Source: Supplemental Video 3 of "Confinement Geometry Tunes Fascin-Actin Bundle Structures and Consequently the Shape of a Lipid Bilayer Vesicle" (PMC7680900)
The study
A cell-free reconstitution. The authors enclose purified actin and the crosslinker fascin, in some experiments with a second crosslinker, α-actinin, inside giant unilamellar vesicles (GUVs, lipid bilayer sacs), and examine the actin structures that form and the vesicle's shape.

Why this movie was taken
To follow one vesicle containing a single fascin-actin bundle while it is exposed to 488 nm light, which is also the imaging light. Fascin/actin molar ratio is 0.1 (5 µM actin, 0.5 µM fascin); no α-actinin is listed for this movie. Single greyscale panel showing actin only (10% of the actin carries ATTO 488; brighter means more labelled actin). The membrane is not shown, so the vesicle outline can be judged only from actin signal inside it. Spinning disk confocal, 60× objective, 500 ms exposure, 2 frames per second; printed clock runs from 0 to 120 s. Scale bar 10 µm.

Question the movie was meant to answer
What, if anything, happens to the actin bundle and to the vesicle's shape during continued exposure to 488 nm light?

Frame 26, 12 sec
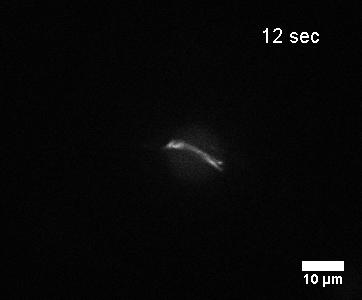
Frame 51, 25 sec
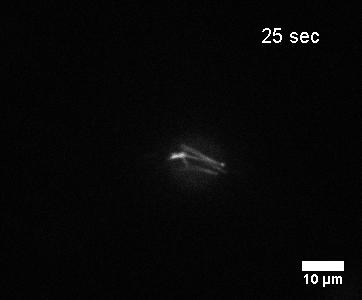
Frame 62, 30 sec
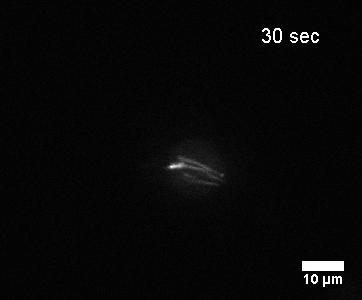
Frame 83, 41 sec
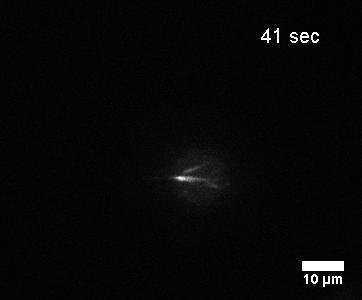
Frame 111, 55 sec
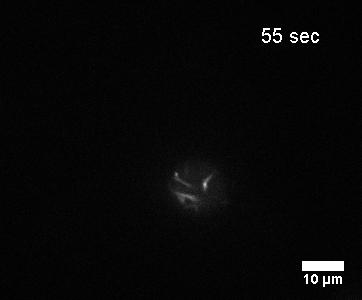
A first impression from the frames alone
The spanning bundle fails by kinking at one site, then splitting lengthwise into sub-bundles. Seen: the bundle keeps its smooth arch to about 16 s, bends sharply at one place by 19 s, shows at least three strands by 25 s, and lies in separate pieces by 55 s. The strands stay straight and several µm long, so cohesion between sub-bundles is lost before the sub-bundles are. Known: excited dyes on actin can sever filaments through reactive oxygen. Inference: light damage to crosslinks or filaments builds up until the most bent site gives way, after which the bundle delaminates. This differs from melting along the whole length or shrinking from the ends. Light as the cause is untested here because there is no unlit control.

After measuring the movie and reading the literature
Actin bundle comes apart at an existing bend
In one lipid sac under blue imaging light, a bent actin bundle frayed at a bend it already had, and long straight strands swung apart before the structure crumbled.

This is one bundle in one vesicle (1 of 1), with no unlit control, z-stack or dose series. The cause and the mechanism are therefore untested here.

The first reader saw a smooth bundle kink, then split lengthwise. The pixels support the splitting but not a new kink. From frame 1 the bundle is compound: a loop at its bright end, two prongs at the other, and a bend of about 30° between bright stub and arm. The authors call it an amalgamated single bundle. The bend stays at 20-30° in odd frames 1-37, reaches about 40° at frames 39-41 and returns to 32° at frame 43.

Strands then fray beside it at frames 38 and 44-48. Two or more ridges appear mid-arm in 4 of the first 49 frames and in 15 of 15 frames from 50 to 64. Total mid-arm signal is roughly kept, 450 to 507, while the brightest ridge dims from 99 to 83. That fits one arm dividing. The 13% rise goes against exact conservation, so some material may have turned into the plane. The upper freed strand has its loose end by the bend and measures 11.5-13.0 µm, about the arm's length. It was released at the bend, either broken there or peeled from an end already there; the movie cannot tell which. A thin link to the stub lasts until about frame 86-90, and pieces follow.

No other movie repeats the full sequence (0 of 5). Video 2, with the same fascin ratio, has a curved network bundle that breaks mid-arc and splays. In Video 5, which also contains alpha-actinin, 0 of 2 single bundles kink or fan. Alpha-actinin-only bundles persist. Composition and exposure differ, so these are comparisons, not controls.

Photodamage is the likely cause, inferred from the paper's report of light-induced disassembly and unchanged vesicles without actin, and from related work. Whether the site fails because it is bent, or because it is a junction, is open.

I read the whole source text and viewed all four figures. The text does not describe the failure site or splitting. Supplemental Figure 3b prints this vesicle, including the bend and side strand at 22 s, but its legend names only disassembly, and its exposure label (0.1 s) conflicts with the legend (500 ms). What is left as new is the order and place of failure in one bundle: a modest detail of a known effect.

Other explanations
1. Peeling only: crosslinks between sub-bundles fail and no filaments are cut; a strand whose end already lay at the junction peels away. For: long straight strands, forks from frame 1, freed strand about as long as the arm. Against: nothing decisive; breakage at the bend and peeling from an existing end look the same here. About 25%.
2. Strands already separate, stacked in depth, and turned into view. For: single plane, drifting vesicle, mid-arm total rises 13% at the fan, strands go in and out of focus. Against: total is roughly kept while the brightest ridge dims 16%; stub and far end stay in place. About 10% as the whole account, likely a part.
3. Straightening driven by vesicle rounding. For: the (bundle-biased) actin outline does round, AR 1.35 to 1.05. Against: AR is still about 1.3 at frames 49-73, after the fan began. About 3%.
4. Compression, bleaching or splice artefact. For: AVI compression texture is visible. Against: changes persist over many frames, no repeats, arm signal at frame 55 not below frame 1. About 2%.

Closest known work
Nearest opened: PMC7680900 (source, whole text and figures): the same vesicle and its disassembly are printed, including a kinked, frayed frame. Left as new: only the order and place of failure, in one bundle.
PMC8050101 (passages opened): Litschel et al.; higher laser power makes actin in vesicles depolymerise through photodamage and the vesicles relax. Same effect and cause; the passages read describe no breakage site or splitting. It cites van der Gucht 2005 for photodamage (not opened).
Listings only, not opened: PMC5077295 (bundles expelled from contracting or compressed actomyosin rings; related idea of curved bundles shedding sub-bundles, no light); PMC10949937 (fascin bundles and cofilin); PMC12086090 (fascin bundle structure); PMC8478941 (fascin and alpha-actinin in vesicles).
Four searches listed no paper describing this order of failure; titles and openings only, so this is weak evidence of absence.

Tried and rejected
A kink newly formed at 19 s: rejected (30° in frame 1). Strict 'one ridge until frame 49': corrected to 45 of 49 frames. General smooth fading with alpha-actinin as a control: weakened, since composition, exposure and frame rate all differ (Video 5, 2 vesicles). Released monomer in the lumen: looked for, not seen by frame 109. Bleaching as cause of the fan: rejected. First crops missed the vesicle. Bend angles after about frame 44 average several strands and are not used.

